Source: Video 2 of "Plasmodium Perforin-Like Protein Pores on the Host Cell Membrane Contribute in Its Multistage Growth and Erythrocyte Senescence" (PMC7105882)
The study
The authors study perforin-like proteins of the malaria parasite Plasmodium falciparum. They make the central MACPF domain of two of these proteins in bacteria (rPMD1 and rPMD2), add it to human red blood cells, and test two small molecules, C01 and C02, designed to bind this domain.

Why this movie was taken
It belongs to a live-imaging set in which uninfected human erythrocytes loaded with the calcium dye Fluo-4 AM (brighter when calcium rises) receive a sublytic dose of rPMD2 (50 ng), with or without a compound. This file is probably rPMD2 plus a compound, likely C01, but the file has no descriptive caption, so this is unsure. The view is a single DIC-type panel; whether Fluo-4 signal is overlaid is unsure. Methods: confocal microscope, 100X lens, 37°C, 1 frame per second, about 30 s before addition, 10 min in total. The file has 255 frames, so its playback timing is unsure. No clock or scale bar is visible.

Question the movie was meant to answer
Do the shape and calcium signal of erythrocytes change or stay the same when rPMD2 and the compound are added together, and if they change, when and in which cells?

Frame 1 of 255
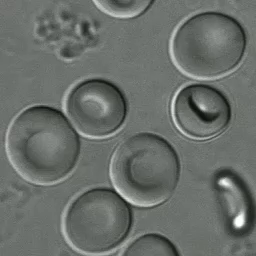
These human erythrocytes are at rest, with intact outlines and most still showing the central dimple of a biconcave disc. That shape depends on a spectrin-actin network under the bilayer and on tightly controlled cell volume. The plasma membrane calcium pump holds cytosolic calcium near or below 100 nM against millimolar levels outside, and the Na/K pump offsets the osmotic pull of haemoglobin. A MACPF domain such as rPMD2 threatens both: in related perforins, monomers bind membrane, oligomerise and insert as a pore. At a sublytic dose, calcium entry could open Gardos potassium channels, shrink the cell, scramble lipids and disturb the skeleton, producing spicules or blebs, while larger leaks would favour swelling and lysis. The compound, if present, should block this at the pore-forming protein.

The starting cells already vary: several have shallow dimples, one smaller cell has a deep, curved fold suggesting a cup-shaped stomatocyte, and one stands on edge, showing its narrow profile. None is spiculated or visibly lysed. The lumpy cluster nearby is probably aggregated platelets or cell remnants, and it predates any change seen here. No distinct Fluo-4 signal is evident, so calcium cannot be judged; shape is the usable readout.

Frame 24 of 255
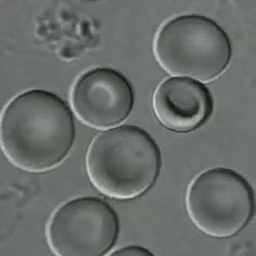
The erythrocytes move and turn without losing their membrane integrity. The narrow cell that stood on edge tips over within a few frames, first showing an oval rim, then lying flat as a round disc with a shallow dimple. Its shape is therefore largely preserved; what changed is its orientation. Neighbouring cells shift in different directions and remake contacts while the lumpy cluster stays put, so these cells are only loosely held to the glass. Settling or weak flow probably drives this. If frames are about a second apart, this is still the roughly 30 s baseline, before any rPMD2.

The cup-shaped cell also tilts, turning its deep fold into a broad crescent, and now touches its larger neighbour. The two sharpest dimples among the large cells soften at about frames 10 to 15, as a dark blur, probably a suspended cell, passes them, and their creases do not return. Their outlines hold or widen by up to about 5%, whereas sphering would narrow them, so tilt or flattening onto the glass is likelier. If this is baseline, such softening needs no pore. No cell shows spicules, blebs or lysis.

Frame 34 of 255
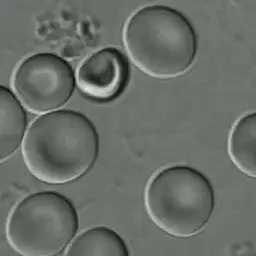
The erythrocytes are carried together in one direction while the adherent cluster stays behind, which points to a surge of fluid. They drift only slightly until frame 33, then jump in a single step by frame 34, most by about half to three-quarters of a cell diameter, and another cell enters the field. The jump probably marks the addition: at one frame per second it falls close to the stated 30 s, and both companion movies show a similar single-step jump near their 26th and 32nd distinct images. What was added is not shown. A stage shift is ruled out by the fixed cluster, though a gap in recording could exaggerate the suddenness.

The cup-shaped cell moves furthest, by more than its own width. It breaks from its large neighbour and comes to rest against the dimpled disc, now showing a deep hollow and a less rounded outline. Tilting and flow on its flexible membrane probably explain this, though an early skeletal change cannot be excluded. The other cells keep smooth rims and similar diameters, which weakens the swelling reading. No spicules, blebs or lysis appear; if protein has just arrived, pores may not yet have assembled.

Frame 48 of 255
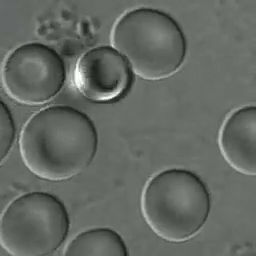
The erythrocytes keep their shape while residual flow carries them slowly in the same direction as the earlier surge. A blurred body, probably an erythrocyte suspended above the focal plane, travels that way much faster, as expected if fluid moves more slowly near the glass. By frame 48 it seems to reach the cup-shaped cell, so the bright flank and halo there are probably optical overlap, not calcium entry, blebbing or escaping contents.

The cup-shaped cell separates from the dimpled disc and presses against the large oval neighbour. Its outline becomes rounder and its hollow swings round, but the cavity remains. The return of a smooth outline favours flexible deformation and tilt over the early skeletal change considered before; mild swelling cannot be excluded in this one cell. The disc keeps its central ring as its contacts loosen, arguing against sphering. No lysis or spicules appear, but whether pores are absent, blocked or still assembling remains unresolved.

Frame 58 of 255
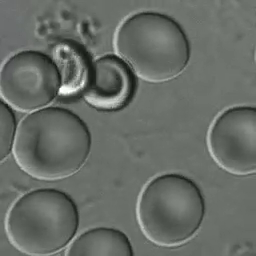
A suspended erythrocyte settles between the dimpled disc and the cup-shaped cell. The blurred body sharpens into a strongly curved, folded cell, narrow at first and then broader as it tips and wedges in. This supports the earlier reading of overlap: the brightest patch stays on the new cell, with shadow along its opposite side, as steep DIC edges would produce, so it is no evidence of calcium entry. Its fold and the small round feature at one end could be a tilted cup, a pit or a vesicle. Because its earlier shape was not seen, rPMD2 cannot be blamed.

The cup-shaped cell is partly overlapped but keeps its hollow and thick rim, which weakens the swelling idea. The disc retains its central ring as it meets the large central cell, whose edge flattens slightly against a neighbour, showing a still-pliable membrane. Drift now differs between cells, so the shared flow is probably fading. None shows spicules or lysis.

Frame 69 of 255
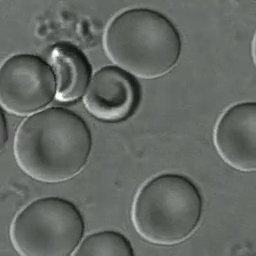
The erythrocytes are settling and rearranging their contacts, and their membranes still behave elastically. The large central cell rounds out the edge it had flattened once its neighbour drifts away, the recovery expected of an intact spectrin network. Cells now move in different directions, supporting the view that the shared flow has faded.

The newly arrived folded cell tips gradually, and its crumpled interior resolves into one smooth, slit-like hollow within a half-moon outline, partly overlapped by the dimpled disc. The small round feature at its end fades and returns, then is lost in the bright rim by frame 69. This favours a fold or pit seen at changing angles over a shed vesicle. A tilted cup-shaped cell is the likeliest reading.

The original cup-shaped cell slides out from the overlap, and its cavity looks shallower beneath a broader rim. Tilt probably explains this, but slight swelling remains possible and worth following. The disc keeps a softer central ring, and no cell shows spicules, blebs or lysis.

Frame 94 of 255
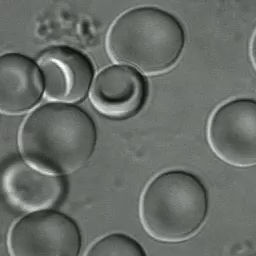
A second suspended erythrocyte sinks into the layer. It first passes as a blur over the cell lying apart from the cluster, then slows and sharpens into a ring with a central depression, partly overlapping the large central cell; it is probably dimpled, but still above focus. Both outlines stay traceable through the overlap, so this is stacking, not fusion or a bleb. Its fast approach refines the earlier reading: flow may persist above the glass even though the settled cells barely drift.

The folded cell tips flatter, opening from a half-moon into a nearly round cell with one smooth crescent hollow, which strengthens the tilted-cup reading. The original cup-shaped cell shows a well-defined cavity again, so progressive swelling is less likely. The disc keeps its central ring, and the large central cell's shading softens under the newcomer.

This is 60 frames after the surge, and no spicules or lysis appear. In the companion movie that is probably rPMD2 alone, Fluo-4 rises in the cells from about 26 distinct images after its jump and spicules appear by about 50. If treatments and frame intervals match those guesses, these cells are being spared; neither is confirmed.

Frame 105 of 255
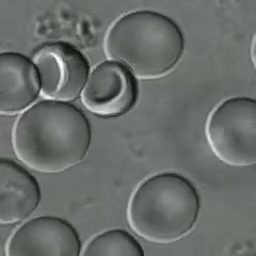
The cup-shaped erythrocyte bends as it is pressed between the folded cell and the large oval one. From about frame 99 its flank facing the folded cell flattens, then dents inward, giving a bean-like outline, while its hollow swings round and deepens in appearance. Its overall size hardly changes. A change confined to the contact side suggests a soft, non-swollen membrane yielding to a neighbour, although tilt may contribute and a local skeletal effect of rPMD2 cannot be excluded. Rounding up once contact is lost would favour elasticity.

The second newcomer comes into focus and slides off the large central cell, which keeps its complete outline, confirming stacking. The newcomer's centre looks shallow and irregularly wrinkled beneath a smooth rim; its shape before it arrived is unknown, so this cannot be assigned to pores. The central cell has a slight kink in its far edge, too small to call a bleb.

A faint blur beside the cell at the other side, whose shading turns mottled, is probably another suspended cell. No spicules or lysis appear.

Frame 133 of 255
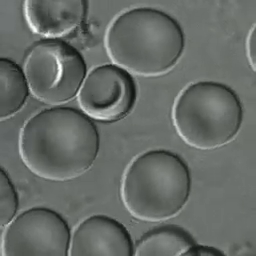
The cup-shaped erythrocyte recovers its outline as its neighbours shift, which is the elastic response I proposed as a test. Its dent shallows by frame 110, and by about frame 119 the flank is convex. It stays smooth when it touches the folded cell again, and its hollow persists. This favours an intact spectrin network over local damage by rPMD2, although tilt may contribute. The slight kink in the large central cell also disappears.

A third suspended cell sweeps past the cup-shaped and large oval cells, then slows over the adherent cluster and sharpens. Its mottled interior probably includes the cluster seen through it, so damage cannot be inferred. The cell whose shading looked mottled earlier is now smooth and softly dimpled, supporting overlap.

The folded cell becomes rounder, with a shorter crescent hollow, and its longest diameter grows by about a tenth. Tilting a rigid cup would not lengthen its widest axis, so this cell is probably opening and spreading on the glass; some loss of the cavity through swelling is possible. No spicules, blebs, lysis or distinct calcium signal appear.

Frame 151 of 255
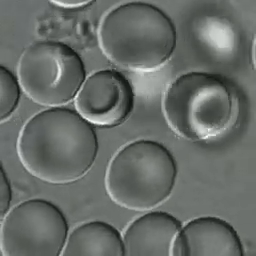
The settled erythrocytes hold their shape while a new wave of suspended cells sweeps over them, suggesting that flow has picked up again above the glass. Until about frame 145 they only creep; two softly dimpled cells meet and part with smooth rims, so their adhesion is weak. By frame 148 several blurred bodies arrive. A glow inside one dimpled cell is replaced three frames later by a similar patch beyond its edge, so this is probably a passing cell bending light, not a Fluo-4 rise. A ring-shaped newcomer, perhaps a biconcave or cup-shaped cell still above focus, then covers much of that cell, whose outline remains traceable.

The folded cell is now almost circular, about 12% wider than at frame 105, and its crescent thins. Sphering should narrow its outline, so a cup unfolding into a flatter disc fits better than swelling. The third newcomer leaves the adherent cluster with a cleaner interior, supporting the overlap reading. The cup-shaped cell keeps its hollow, and no spicules or lysis appear.

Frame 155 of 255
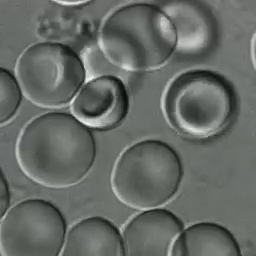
Suspended erythrocytes are sinking onto the settled layer and stacking, with no sign that their membranes fail. The ring-shaped newcomer slides across the dimpled cell until the two are nearly concentric, fastest at first and then slowing, while its ring widens and sharpens. Because the ring moves independently of the outline beneath it, this is probably one cell coming into focus over another, not the lower cell suddenly becoming cup-shaped.

Beside the upper oval cell, a bright blurred body opens into a ring with a duller centre as it descends, supporting the earlier reading of brightness as light bending rather than a Fluo-4 rise. Another suspended cell crosses that oval cell's edge toward the folded cell; its curved shadow shows through the intact outline.

The cup-shaped cell becomes more oval along its contact with the folded cell, and its hollow narrows and darkens. Pressure plus tilt probably explains this, as before, though a skeletal effect of rPMD2 cannot be excluded. No spicules, blebs or lysis appear.

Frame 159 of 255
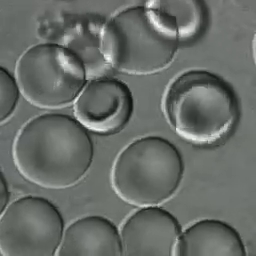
The cup-shaped erythrocyte springs back toward a round outline, so the squeeze seen at frame 155 was reversible. As it slides slightly along the folded cell, its oval form relaxes and its narrow, dark hollow opens into a paler bowl with a curved shadow along one side. Its overall size barely changes, so elastic recovery plus tilt fits better than swelling, and lasting skeletal damage by rPMD2 becomes less likely.

The suspended cell withdraws across the upper oval cell, creeping until frame 157 and then shifting abruptly to lie between it, the folded cell and the adherent cluster. Its bright edge now crosses the folded cell, whose crescent is nearly lost, so cavity loss there cannot be judged. The ring-shaped newcomer slides off centre over the dimpled cell, again showing that these are two stacked cells. At the lower edge, two overlapping cells draw apart with smooth rims, so no fusion occurred. No spicules, lysis or distinct calcium rise appear.

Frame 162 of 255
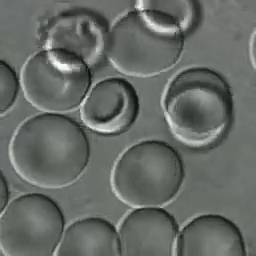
The suspended erythrocyte between the upper oval cell, folded cell and adherent cluster keeps settling without visibly harming the cells it crosses. It leaves the upper oval cell, whose rim is smooth and complete where it was covered, and sharpens into a ring over the cluster and the folded cell's edge. Its uneven inner border and dark knob could be cluster material seen through it, but a cell that was already irregular, or early spiculation, cannot be excluded until it moves clear.

The folded cell shows only a short central streak of its former crescent. Its longest diameter is unchanged, so further flattening or tilt remains likelier than sphering, though the overlap limits this reading.

The cup-shaped cell slides off the large central cell it had been resting against, opening a gap, and flattens slightly against the folded one; its hollow elongates but persists, consistent with a pliable, non-swollen membrane. The ring-shaped newcomer slips further across the dimpled cell, exposing more of its intact outline. No lysis or distinct calcium rise appears.

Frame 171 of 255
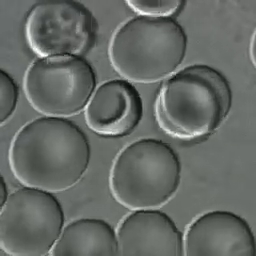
The folded erythrocyte still has its hollow, so my remark that its crescent was nearly lost was premature. As the suspended cell withdraws from it, the short streak lengthens and by frame 167 bends into a corner-shaped ridge around a shallow depression, which then holds steady. Its outline stays slightly oval and no larger. Persistent relief in a non-spherical cell argues against swelling by rPMD2, and tilt probably accounts for the crescent's changing form.

The suspended cell moves over the fixed cluster, quickly until about frame 167 and then barely. Its interior turns mottled as it covers the cluster, while its rim stays round and smooth. This favours cluster material seen through it and weakens the spiculation reading, although its own surface remains hidden.

The stacked newcomer slides further aside, exposing the lower cell's intact rim, and the overlapping pair at the lower edge parts completely, confirming weak adhesion without fusion. The cup-shaped cell keeps its cavity. No lysis or distinct calcium rise appears.

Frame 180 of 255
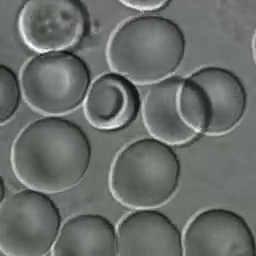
The two stacked erythrocytes slip apart as whole cells, with no sign that contact has joined their membranes. They move in opposite directions, fastest around frames 174 to 177 and then slowly, until only about a third of each is covered. Each now shows a smooth rim and gentle central shading. The newcomer's strong ring and dark centre fade as the overlap shrinks, so I over-read them as a possible cup: the two cells' relief probably added together optically.

The suspended cell drifts off the fixed cluster, and by frames 179 to 180 small pieces of the cluster emerge beyond its smooth rim while its mottling thins. This supports cluster material seen through it over spiculation, although the remaining dark spots could still belong to the cell.

The cup-shaped cell slides toward the upper oval cell, and its hollow becomes rounder without a clear size change; tilt is likelier than swelling. The folded cell keeps its ridge. No spicules, lysis or distinct calcium rise appear, but this cannot show whether the compound is protecting them.

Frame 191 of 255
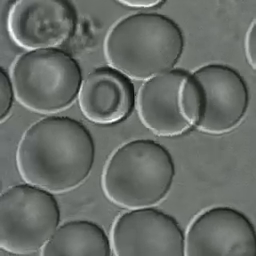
The cup-shaped erythrocyte tips until its mouth probably faces the viewer more directly, without losing its cavity. Its hollow stays an off-centre crescent until about frame 189, then by frame 191 closes into an oval ring nearer the middle, while the cell's outline stays round and similar in size. Swelling should make the hollow shallower, so this supports tilt, although slow rPMD2-driven change remains possible.

The folded cell follows a gentler course. Its corner-shaped ridge rounds into an arc around a broad central depression, so it now resembles a shallow dimpled disc more than a deep cup. Along the lower edge, a cell squeezed between neighbours rounds out as one slides away, another sign of elastic recovery.

The suspended cell moves further off the cluster. Its remaining dark spots stay nearly in place as it slides, favouring cluster material beneath it, and a curved inner border suggests its own dimple. A tiny spot in the dimpled disc below becomes clearer, perhaps a membrane pit or vesicle. No spicules, lysis or distinct calcium rise appear.

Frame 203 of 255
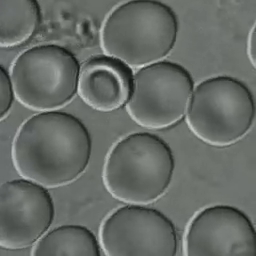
The erythrocyte that looked mottled over the cluster is smooth once it slides clear, which settles the question I left open: its dark spots were cluster material, not spicules. It moves fastest around frames 195 to 197. Its inner border then gives way to soft shading, probably because it lies flatter on the glass, so that border is weak evidence for its own dimple.

The two stacked cells finish parting, their overlap narrowing to little more than edge contact. Both keep round, smooth rims, with no tether or fusion. The cup-shaped cell moves into the niche between the folded cell, the upper oval cell and the nearer of that pair. Its ring-shaped hollow persists but shifts off centre again at an unchanged diameter, supporting tilt over swelling.

The tiny spot in the dimpled disc blurs into a faint streak, which leaves a pit, fold or vesicle all possible. No lysis or distinct calcium rise appears; without a confirmed matched control, unblocked pores could simply be too few to show.

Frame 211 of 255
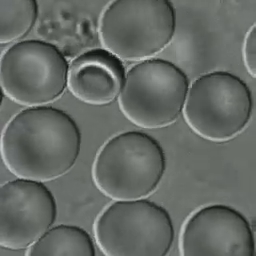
The cup-shaped erythrocyte tips again while the loosely held layer is nudged along, and its deep cavity survives. Until frame 206 its ring changes little; by frames 210 to 211 the hollow has become a wide oval near the side facing the folded cell and open space, and the opposite wall is broader and darker. Its outline stays nearly the same size, so rolling against its neighbours fits better than swelling or calcium-driven shrinkage.

The folded cell keeps its central arc. Most cells creep the same way past the fixed cluster in small, uneven steps, the largest seen around frames 205 to 207, while one at the edge barely follows, so weak flow and uneven adhesion probably drive this.

A glow crosses the outer cell of the parted pair at frames 207 to 208, then a blurred patch lies in cell-free space at 210 to 211. This is probably a suspended cell bending light, not a Fluo-4 rise. The dimpled disc now presses on the cell below with smooth rims. No spicules, blebs or lysis appear.

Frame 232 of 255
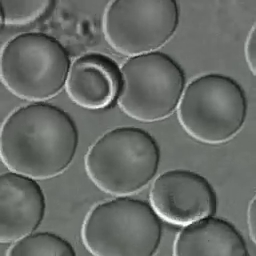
A suspended erythrocyte tumbles onto the cell at the lower edge, then slides off and settles flat beside it, apparently unharmed. It arrives as a bright blur at frame 215, sharpens into a strongly curved, tilted form by 218 to 221, and emerges past the lower cell's rim from about 221, moving more slowly after 229. Its glare fades as it levels, leaving a smooth, slightly oval cell with a shallow crescent hollow. This behaviour fits steep membrane slopes bending light rather than a Fluo-4 rise, and the hollow argues against sphering. The covered cell regains a complete rim.

The blurred patch seen beside the upper large cell crosses it and the cluster by 221; a rim overlapping the corner cell from 225 is probably the same body settling.

The cup-shaped cell's hollow turns until its thick wall faces the neighbour it now presses or overlaps. Its size hardly changes, again favouring rolling over swelling. The folded cell keeps its arc. The dimpled disc's tiny spot is distinct again, so it is a lasting pit or vesicle; similar faint spots were present in two cells before the surge. No spicules, blebs or lysis appear, though whether the compound or too few pores explains this stays open.

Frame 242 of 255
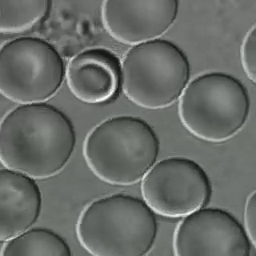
The cup-shaped erythrocyte and its larger neighbour come apart undamaged. The neighbour keeps a concave flank where the cup sits until about frame 240, then shows a complete, convex rim by 242. This may be a pressed-in dent springing back, as an intact spectrin network would allow, or simply the end of an overlap. The cup's mouth meanwhile turns from an oval parallel to the contact to one more across it, with an almost unchanged outline, so rolling again fits better than swelling.

The newest settled cell spreads slightly wider as its crescent hollow and bright lower rim fade. Sphering would narrow it, so this is probably the end of its levelling onto the glass. It meets the dimpled disc, which has parted from the large cell below without a tether. That lower cell does not round out at once: from about frame 238 its rim shows one blunt corner near the former contact. It was already angular when crowded earlier, so a slow mechanical memory or uneven adhesion is likelier than a first spicule. The folded cell moves away from the cup against the general drift, and its arc shrinks but remains.

No clear spicules, blebs, lysis or distinct calcium rise appear.

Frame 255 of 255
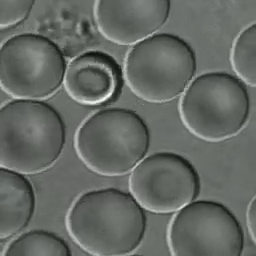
The erythrocytes end the recording intact and mostly still showing central relief, creeping with weak flow past the fixed cluster. The cup-shaped cell rolls slightly and rests against the folded cell again; its oval mouth narrows and becomes more central, mainly by frame 249, inside an outline of nearly unchanged size. Swelling should flatten that cavity, so tilt remains the better reading. As a gap opens, its larger neighbour becomes rounder on the freed side, which leans toward elastic recovery, though lost overlap could contribute.

The newest settled cell shows a faint, nearly centred round dimple, supporting levelling over sphering. The folded cell's arc softens into a diffuse patch, consistent with a shallow dimple. The large cell at the lower edge keeps its single blunt corner without growing spicules.

Across the movie, no cell visibly lyses, blebs or becomes spiculated in the 221 frames after the surge. In the companion movie that is probably rPMD2 alone, every cell in view brightens with Fluo-4 and most are spiculated within about 75 images of its jump. That contrast fits blocked pores, but treatments and intervals are unconfirmed. No cell here brightens in Fluo-4; without visible resting fluorescence, the channel may simply be missing.

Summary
Erythrocytes stay dimpled and pliable because a spectrin-actin network supports the bilayer while ion pumps control volume and keep calcium low. MACPF pores would threaten this balance; a compound binding rPMD2 should protect it. Here the cells kept their integrity while flow moved them. By frame 24 an edge-on cell had tipped into a dimpled disc, and two sharp dimples had softened. A single-step surge between frames 33 and 34, probably the addition, shifted the loosely held cells past the fixed cluster. Suspended cells then settled through frame 232, some stacking and separating without fusion. The cup-shaped cell dented at 99–105, rounded out by 119, and recovered from another squeeze between 155 and 159, consistent with an elastic skeleton. Its cavity turned and changed apparent depth but remained at 255, in an outline of nearly constant size. The folded cell widened by about 12% between 105 and 151, then held: a cup opening into a flatter disc, not just tilt. No visible cell lysed, blebbed or became spiculated; one crowded cell kept a single blunt corner from about 238. Frame numbers are used because elapsed time is not confirmed.

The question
The movie answers this partly. Gross shape is maintained: frames 1, 69, 155, 191 and 255 show intact cells, and an isolated cell followed from 34 to 254 keeps its outline area within about 5%. The visible changes, mainly in the cup-shaped and folded cells, fit tilt, contact, settling and flattening better than pore damage. Softer central shading at 255 is weak evidence for swelling, because the clearest dimples of frame 1 softened before the surge; turnover of cells, tilt and focus still prevent me from excluding it.

A companion movie, probably rPMD2 alone, shows what failure looks like: Fluo-4 rises in every visible cell from about 26 distinct images after its jump, spicules appear by about 50 and cover most cells by about 75. Here 221 frames pass after the surge with neither. That supports protection if the frame intervals and treatments are as guessed, but neither is labelled. Calcium is only weakly answered: passing brightness, as at 148–155, follows suspended cells, and no cell brightens in Fluo-4, but the absence of visible resting fluorescence means the channel may not be shown in this file.

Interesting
First, the cup-shaped cell keeps a deep cavity while the folded cell unfolds beside it. They may differ in surface-to-volume ratio or membrane asymmetry, one being a stable stomatocyte and the other only transiently bent. I am confident of the two courses, less so of the cause. Three-dimensional membrane imaging, before and after rPMD2, would measure volume and area.

Second, the cup cell's contact dents reverse within tens of frames or less, suggesting preserved deformability, whereas one crowded cell keeps a corner for at least 15 frames. Confidence is moderate because tilt contributes. Micropipette aspiration or timed microfluidic squeezing with buffer, compound, rPMD2, or both would test whether pores slow recovery before shape changes.

Third, stacked cells repeatedly part without visible tethers, as at 171–203, suggesting weak adhesion. In other work, calcium entry leads to phosphatidylserine exposure, which is thought to mediate red cell adhesion to the vessel wall (PMC3577872), so easy separation might indicate little scrambling. This is speculative: flow and simple overlap could explain it. Annexin V staining with controlled-force detachment, alongside confirmed calcium imaging and an ionophore control, would test it.

